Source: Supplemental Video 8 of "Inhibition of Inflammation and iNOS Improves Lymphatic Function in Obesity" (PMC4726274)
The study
The authors feed male C57BL/6 mice a high fat diet for 8–10 weeks to make them obese, and test whether inflammation and the enzyme iNOS (inducible nitric oxide synthase) play a part in how lymphatic vessels work in obesity. Lean and obese mice receive drug or vehicle.

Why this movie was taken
It is one of a set of four (lean or obese, vehicle or 1400W, a selective iNOS inhibitor). By its order in the set, this one is an obese mouse given 1400W (10 mg/kg/day intraperitoneally for 10 days). Indocyanine green (ICG), a near-infrared dye bound by albumin and taken up by lymphatic vessels, was injected into the skin of the right distal hind paw; imaging began 20 min later under isoflurane anaesthesia. The injection site is at the top right. Single greyscale panel; brightness is ICG fluorescence. One image every 8 s for 30 min, condensed to about 30 s; the authors quantified only the final 20 min. No clock or scale bar.

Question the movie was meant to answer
How does the ICG signal along the hindlimb collecting lymphatics change over time, and do the vessels pulse, and how often?

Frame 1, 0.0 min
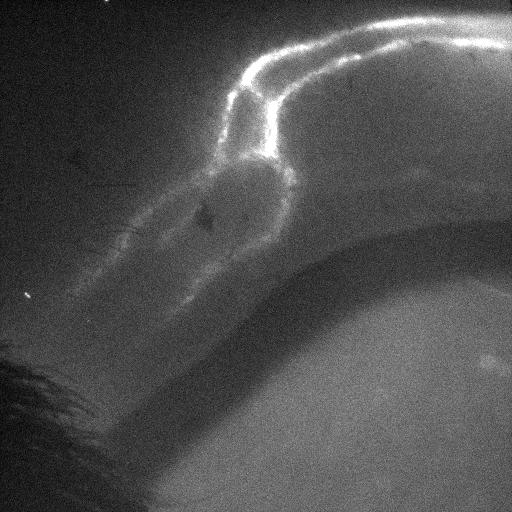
The collecting lymphatics of this hindlimb are carrying albumin-bound ICG from the paw toward the body. Initial lymphatics in the paw skin take up fluid and protein and pass them to collectors, which are chains of valved segments (lymphangions) wrapped in muscle. In a healthy collector, pacemaker depolarisations trigger calcium entry and contraction, and the valves make each squeeze net forward flow. Brief nitric oxide from endothelial eNOS helps the segment relax and refill. In inflamed tissue, iNOS, largely in infiltrating myeloid cells, can flood the wall with nitric oxide and blunt this rhythm. If this is the obese, 1400W-treated animal, the movie tests whether its vessels pump with iNOS blocked; judging the drug's effect needs the vehicle and lean movies.

Twenty minutes after injection, lymph has already filled two roughly parallel collectors along the foot. They are linked by a short cross-branch near the bend, probably the ankle, and continue up the leg as fainter branches around a loop. The dye stays mostly confined to vessels, without obvious widespread dermal leakage. Uneven, beaded filling probably reflects lymphangions and valves, and the proximal dimness less dye or deeper vessels. Contraction cannot be judged from one frame.

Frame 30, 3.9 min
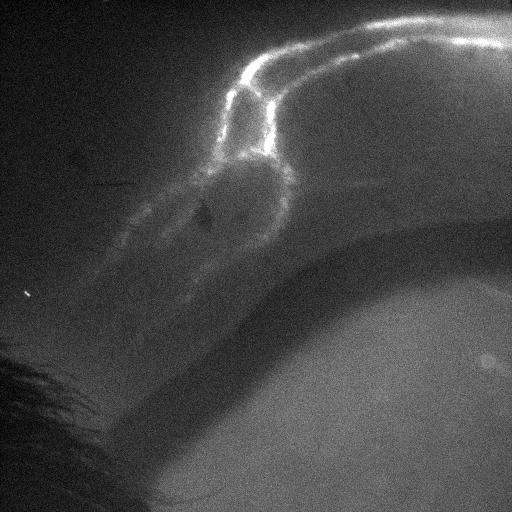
The outer of the two routes is already pumping rhythmically. Its ankle segment, the crown of the loop joining it and the leg branch beyond it lose dye nearly together within one 8 s image, then reload over the next 16–24 s. This recurs at about 0.3, 0.7, 1.1, 1.6, 2.1, 2.8, 3.3 and 3.9 min, roughly two beats per minute. Sudden emptying with slower reloading fits lymphangions contracting and then refilling. In mouse collectors, contraction waves conduct at 8–10 mm/s (PMC7600536), so a whole coupled chain could empty between two images. As the outer route empties, the cross-branch and near limb of the loop usually brighten, so a change in lighting or focus cannot explain the beat. Lymph is probably backed up or diverted inward while the outer route is shut.

The inner ankle segment shows no such beat and slowly gains dye. A short side branch off the loop lights from 0.5 to 0.8 min, a passing bolus whose direction cannot be read. The vessels hold dye without obvious spreading leakage. This rhythm alone does not show an effect of 1400W.

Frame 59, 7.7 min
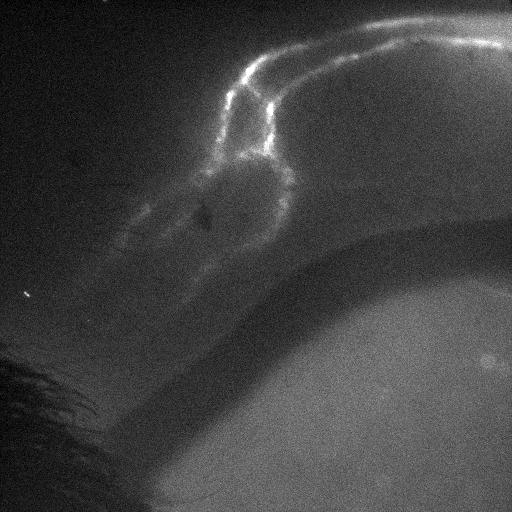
The outer route keeps beating, now about every 16–32 s (4.3, 4.8, 5.2, 5.5, 5.9, 6.5, 6.9, 7.3 and 7.6 min), but each beat has less dye to move. The leg branch still empties and reloads with the ankle segment, while its loaded column falls to about half by 7.7 min. The crown of the loop empties most clearly at each beat, and the near loop limb often brightens as it does, so the two routes remain out of step. A steady rhythm on a shrinking load fits working lymphangions with falling filling.

Upstream, the outer foot collector loses signal steadily, probably because less dye arrives from the paw, although lower filling or higher wall tone could contribute. The inner foot collector behaves differently: between 6.1 and 6.4 min its ankle half loses about half its dye, and the inner ankle segment dips with it. The collector then reloads slowly until about 7.6 min. This is too abrupt for depot depletion and probably marks a contraction or a brief interruption of inflow. The vessels stay sharply outlined, without new dermal leakage.

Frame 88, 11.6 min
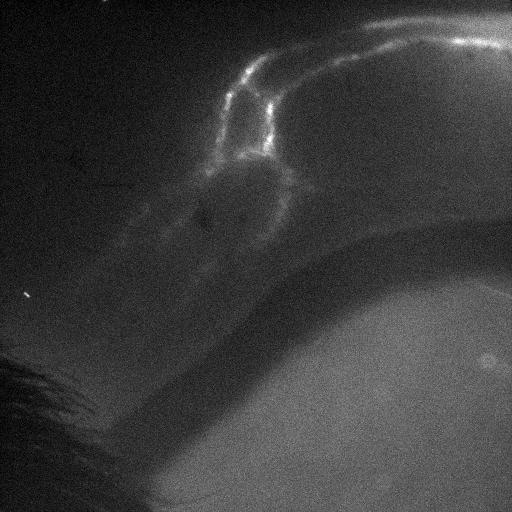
A large bolus passes up the outer route, and dye then enters the side branch off the loop. The outer route beats every 24 s or so until 9.2 min. At 9.1 min dye fills the ankle segment and a beaded column in the leg, and at 9.2 min both empty while the near loop limb brightens. The middle of the outer foot collector loses its dye between about 8.9 and 9.5 min and stays nearly empty, and the inner foot collector drops at 9.5 min. Foot segments have probably ejected into the ankle faster than they refill, although an interruption of inflow would also empty them.

As the loop dims, the lower side branch fills outward from it, part way at 9.5 min and fully at 9.6 min. It empties within one image at 10.0 min, refills by 10.1–10.4 min, empties at 10.5 min, refills more weakly and is gone by 11.1 min except for a stub. Outward filling favours lymph pushed from the loop into a collateral or a tributary with a leaky valve. Such abrupt, repeated emptying fits contraction of the branch or swings in loop pressure better than slow drainage. After 10.3 min the outer beats slow to about one in 48 s.

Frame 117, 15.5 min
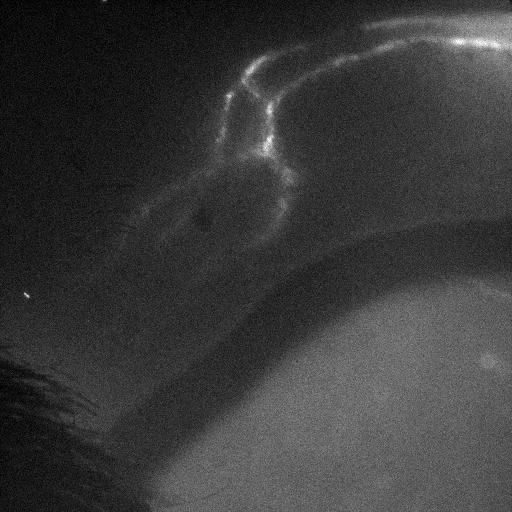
A single bolus can be followed from foot to leg, showing the forward direction of the outer route. By 13.2 min dye bridges the nearly empty middle of the outer foot collector; at 13.3 min the ankle segment is full and the leg branch gains a beaded column; at 13.5 min both have emptied, while the near loop limb brightens sharply. By 13.6 min the foot collector is empty again along its middle. A contraction near the paw probably drove this bolus through open valves, and the next outer beat then pushed or shut lymph toward the inner route.

The outer route otherwise keeps its own rhythm, slowly at first (11.9 and 12.7 min), then about every 24 s from 13.5 to 14.7 min, then again at 15.5 min. At 15.5 min the ankle segment thins, a dark gap opens at its junction with the foot collector and the cross-branch stands out, as expected if that stretch is contracted or its valve shut. The inner foot collector also loses much of its dye for one image at 12.7 min, when the near loop limb brightens. Such contractions in the foot are rare compared with the ankle beat. The inner ankle segment slowly loses dye.

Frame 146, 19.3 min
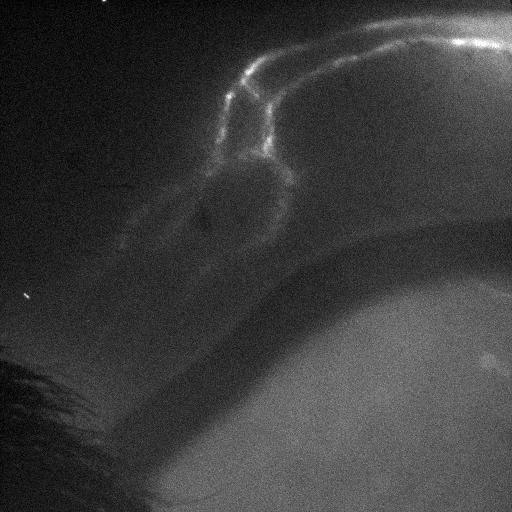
The outer route relaxes and reloads after the 15.5 min beat, then goes on beating more slowly. Dye returns to its ankle segment by about 15.6–15.9 min. Further beats follow at 16.4, 16.9, 17.5, 18.1, 18.8 and 19.3 min, some 32–56 s apart. Each shows best at the crown of the loop, which usually loses about half its dye in one image, while the ankle segment dips less. The cross-branch brightens in the same images. No full column reaches the leg, only weak, patchy dye, so the vessels contract but have little dye to eject. Slower beating would fit weaker filling, since lymphatic pacemakers speed up with pressure (PMC7600536), but pressure is not measured.

The middle of the outer foot collector regains a thin continuous line between about 17.0 and 17.4 min and keeps it. Its emptying was therefore reversible, so steady depletion of the depot cannot fully explain it; renewed inflow or relaxation of a contracted stretch is more likely. The inner ankle segment dims a little further through this interval.

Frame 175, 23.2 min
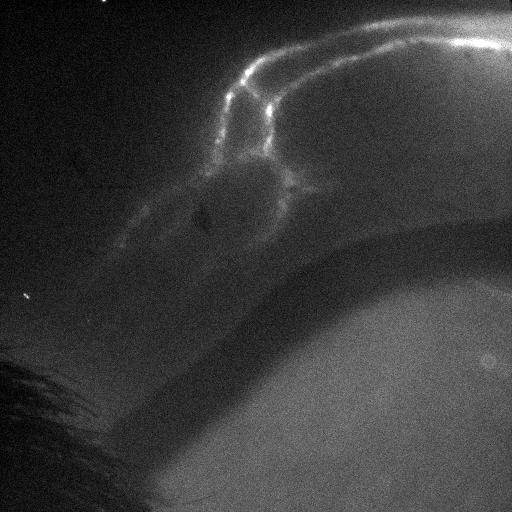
Fresh dye arrives from the foot, and the outer beat then loads the inner route. The outer route contracts at 20.0, 20.5, 21.2, 21.7, 22.3 and 22.8 min, every 32–40 s. From 21.2 to 21.9 min the outer foot collector brightens along its middle, and by 22.1 min the outer ankle segment and leg branch hold more dye. At 22.3 min that ankle segment loses over 40% of its signal within one image. In the same image the cross-branch, inner ankle segment and near loop limb brighten, and the last two keep most of the gain. Renewed inflow meeting a contracted outer route probably sends lymph inward through the cross-branch, although flow direction there is not resolved.

The side branch starts to fill from the loop at that beat. Its stub lengthens by 22.5 min and reaches further out by 23.1–23.2 min. This slower outward progression again favours filling from the loop, into a collateral or a tributary with a leaky valve. The far inner limb hardly gains dye, which argues against a global brightness shift. Weak ejection or downstream resistance could leave lymph banked here; neither is measured.

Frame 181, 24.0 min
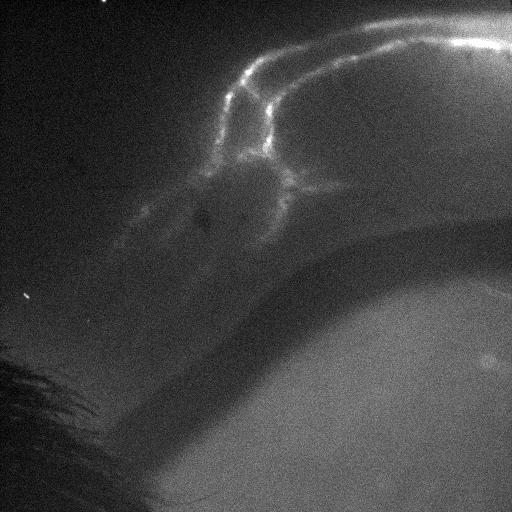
The outer route beats twice, and the loop pushes lymph further into its side branch. At 23.3 min the outer ankle segment loses about 40% of its dye within one image and reloads by 23.5–23.6 min. At 23.7 min the crown of the loop empties, with the ankle segment following at 23.9 min and reloading by 24.0 min. The beads beyond it in the leg fade and return as well. Emptying of the crown before the ankle would fit a contraction spreading back from the leg side, but a wave cannot be followed in images 8 s apart. The cross-branch and inner ankle segment brighten slightly as the outer route empties, so a global brightness change is unlikely.

Dye reaches clearly further along the side branch in the same image as the 23.3 min beat and stays there, forming a longer continuous line by 24.0 min. That timing suggests closure of the outer route raises pressure in the loop and helps drive dye outward, into a collateral or through a leaky valve. The branch does not empty between beats, so something probably limits its return.

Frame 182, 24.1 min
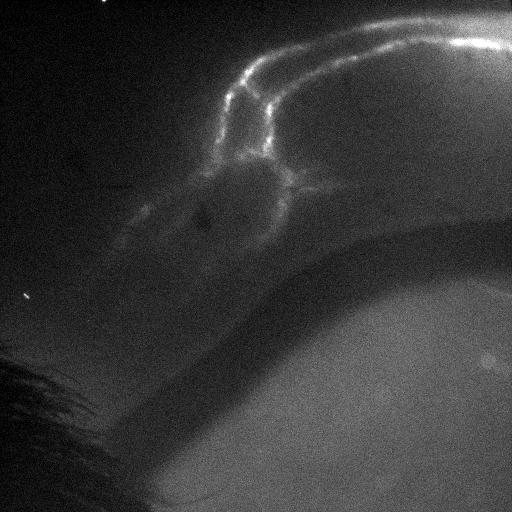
The collectors are holding their load, with no clear bolus passing in these few seconds. Both ankle segments and the loop keep nearly the same dye as at 24.0 min, and the outer leg branch still shows only its faint, patchy beads. The outer ankle segment neither dips nor visibly gains, so its partial recovery from the last dip has levelled off, which would fit a lymphangion between beats. A contraction that began and ended between two images would not show, however.

The side branch remains filled but extends no further, and its outer part looks slightly fainter. The loop's push into it has probably paused, with pressures near balance. The inner end of the cross-branch is also a little weaker, but both differences are close to the flicker between images, so neither shows valve closure or a change in flow. This interval adds no beat to a pulse count.

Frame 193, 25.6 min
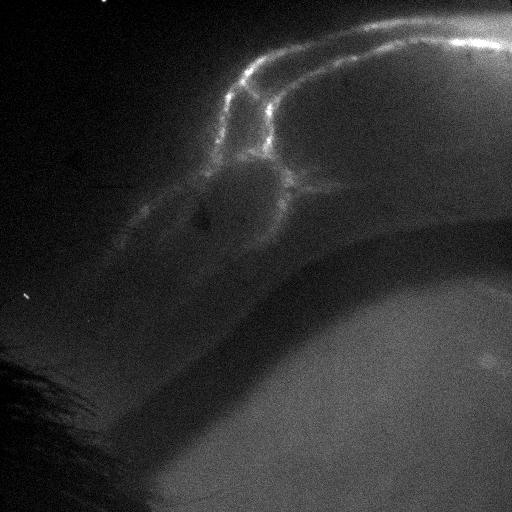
The outer collector empties and reloads at a steady half-minute beat. Its ankle segment thins at 24.3–24.4 min and reloads by 24.7 min, then loses about 40% of its dye by 24.8 min, leaving a dark gap at its junction. It refills by 25.1 min, partly empties at 25.3 min and is loaded again by 25.5–25.6 min. The outer leg branch loses and regains its beaded column nearly in step, which fits contraction spreading quickly between electrically coupled lymphangions, then joint refilling. Because reloading takes two or three images, much faster hidden beats are unlikely in this segment.

At 24.8 min the inner ankle segment stays full and even gains a little, the cross-branch stands out and both the near and far parts of the inner loop limb brighten. The outer foot collector behind the gap brightens too. Lymph is probably held up or diverted inward while the outer route is closed, though flow direction is not resolved. The side branch stays filled and gains slightly with the beat, so loop pressure probably persists and rises briefly each time.

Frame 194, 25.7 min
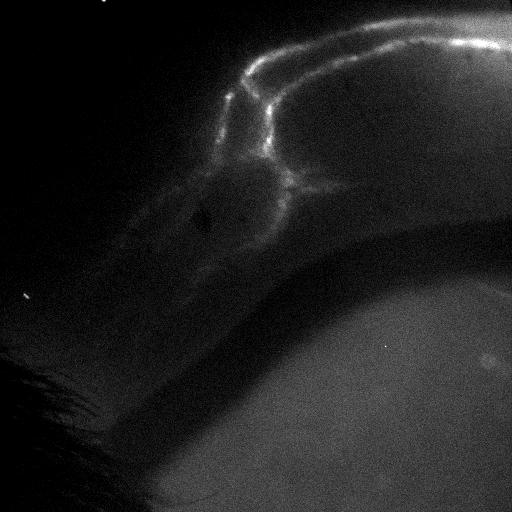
The outer collector has contracted again, repeating the 24.8 min beat. Within a single image interval its ankle segment thins and loses about a third of its dye, and a dark gap reopens at its junction with the foot collector. The beaded column in the outer leg branch fades with it. This fits lymphangions along the route squeezing almost together, with the contracted or valve-closed junction briefly cutting off refilling. The bolus itself is not seen arriving further up the leg.

Meanwhile the inner ankle segment stays loaded, the cross-branch stands out, and the inner loop limb fills and extends as a faint line into the leg. The whole picture darkens by an equal step here, limb and surroundings alike, so vessels must be judged against nearby tissue; by that measure the outer route loses dye and the inner route gains it. The recurrence strengthens the idea that lymph is diverted inward while the outer route is shut, although the inner route ejecting its own bolus would look similar. The beat comes 24 s after the last, within the half-minute rhythm.

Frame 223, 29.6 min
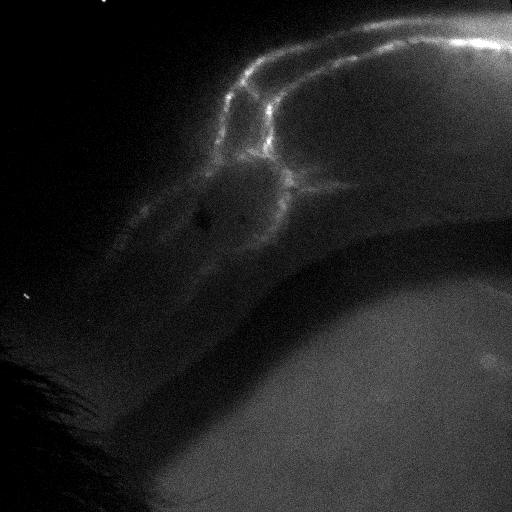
The outer collector beats steadily through this interval, refilling fully between contractions. After the 25.7 min beat it empties again at about 26.1, 26.7, 27.2, 27.6, 28.1, 28.5, 28.9 and 29.3 min, one beat every 24–32 s, or a little over two per minute. Each time the crown of the loop, the outer ankle segment and the leg beads lose dye and reload within two or three images, and the junction with the foot collector darkens and is bridged again. In some beats the ankle segment empties one image after the crown, never before it. This regular pattern fits coupled lymphangions driven by a common pacemaker.

The cross-branch, near loop limb and side branch gain dye in the same images as the outer route empties. Closure of the outer route therefore probably raises pressure in the loop at each beat. The side branch keeps what it gains and ends this interval brighter than it began, suggesting persistent pressure or poor drainage. The inner ankle segment stays loaded, with only small rises at the beat. Whether 1400W supports this pumping cannot be read from this vessel alone.

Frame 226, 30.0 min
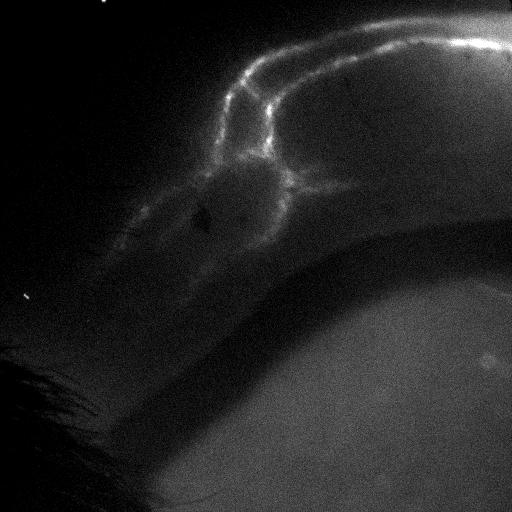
The outer collector contracts once more at 29.7 min, about 24 s after the beat at 29.3 min, and refills. Within one image interval the leg end of its ankle segment and the crown of the loop darken and the leg beads almost vanish, while the end nearest the foot collector is still loaded. The image has probably caught the contraction part-way, with the leg side emptying first. By 29.9 min dye again reaches the end of the segment and the beads are returning, and by 30.0 min they are clear. Emptying in about 8 s and refilling over about 16 s fits a brief lymphangion contraction followed by relaxation, although wall movement is not resolved.

The inner ankle segment stays loaded, and the near loop limb and side branch brighten at the beat, so it is not a global dimming. The inner limb's faint continuation into the leg weakens rather than fills, however, so lymph seems to back up around the loop more than it leaves by the inner route.

At the end of recording the outer vessel still pulses regularly, but with weak proximal filling and an undrained side branch. Whether 1400W preserves this rhythm cannot be judged from this movie alone.

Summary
Collecting lymphatics carry albumin-bound ICG from the paw up the leg, and the outer route pumps rhythmically from the first minute to the last. At each beat its ankle segment, the crown of the loop and usually the leg branch lose dye within one 8 s image, then reload over 16–24 s. The cross-branch and near inner limb of the loop usually brighten at that moment, so lymph is probably backed up or diverted inward while the outer route is shut. Dye load falls over the first half. The middle of the outer foot collector empties at about 9.0–9.5 min and refills at about 17.0–17.4 min. At 13.2–13.5 min one bolus can be followed from foot to ankle to leg. A side branch fills and empties three times between 9.5 and 11.1 min, then fills again from 22.3 min and stays filled. Fresh dye from the foot reloads the ankle from about 21.2 min. At 30.0 min the inner ankle segment is as loaded as at the start, but the outer leg branch peaks at about half its early level. Uniform darkening of the picture after 24.1 and 25.7 min does not explain this. No clear dermal leakage appeared.

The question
Largely answered for the outer route. It empties about 2.4 times per minute in the first 10 min, slows to about one beat in 30–55 s between 10 and 20 min (with a faster run at 13.5–14.7 min), and beats every 24–32 s from 23 min on. In the final 20 min there are about 36 emptyings, 1.8 per minute. Beats falling between images could be missed, so this is a lower estimate. The inner ankle segment shows no clear rhythm of its own, and clear foot-collector contractions are rare. By the same measure, a leg collector in the obese vehicle movie empties 14 times in its last 20 min (0.7 per minute), and collectors in the lean vehicle movie 1.0–1.5 per minute. That direction fits improved pumping with iNOS blocked, and another iNOS inhibitor raised lymphatic pulses in arthritic mice (PMC4789262). One animal per group and different vessels cannot establish a drug effect.

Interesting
First, the side branch fills outward from the loop, and late in the movie it brightens further with most outer beats without draining. Around 10 min the same branch emptied abruptly and repeatedly. This could be a collateral opening or a tributary with leaky valves under raised pressure. I am fairly confident of the filling direction, not of the cause. Tracking dye injected into the branch's own territory and staining its valves would test it.

Second, the outer ankle segment, loop crown and leg branch empty almost together while the inner ankle segment stays loaded, and the crown sometimes empties one image before the ankle. The outer route may have its own pacemaker, with coupling along it and contractions starting on the leg side; in mouse popliteal lymphatics contractions more often start downstream (PMC7600536). Confidence is moderate. Imaging several times per second, or calcium imaging in lymphatic muscle with gap-junction blockade, would test it.

Third, the middle of the outer foot collector empties within about half a minute near 9 min, passes one bolus at 13.2 min and refills at about 17.2 min. This could be a sustained rise in local tone or interrupted inflow. The reversal is clear, but the mechanism is a guess; measuring diameter and pressure, with local application of a nitric oxide donor, could separate them.

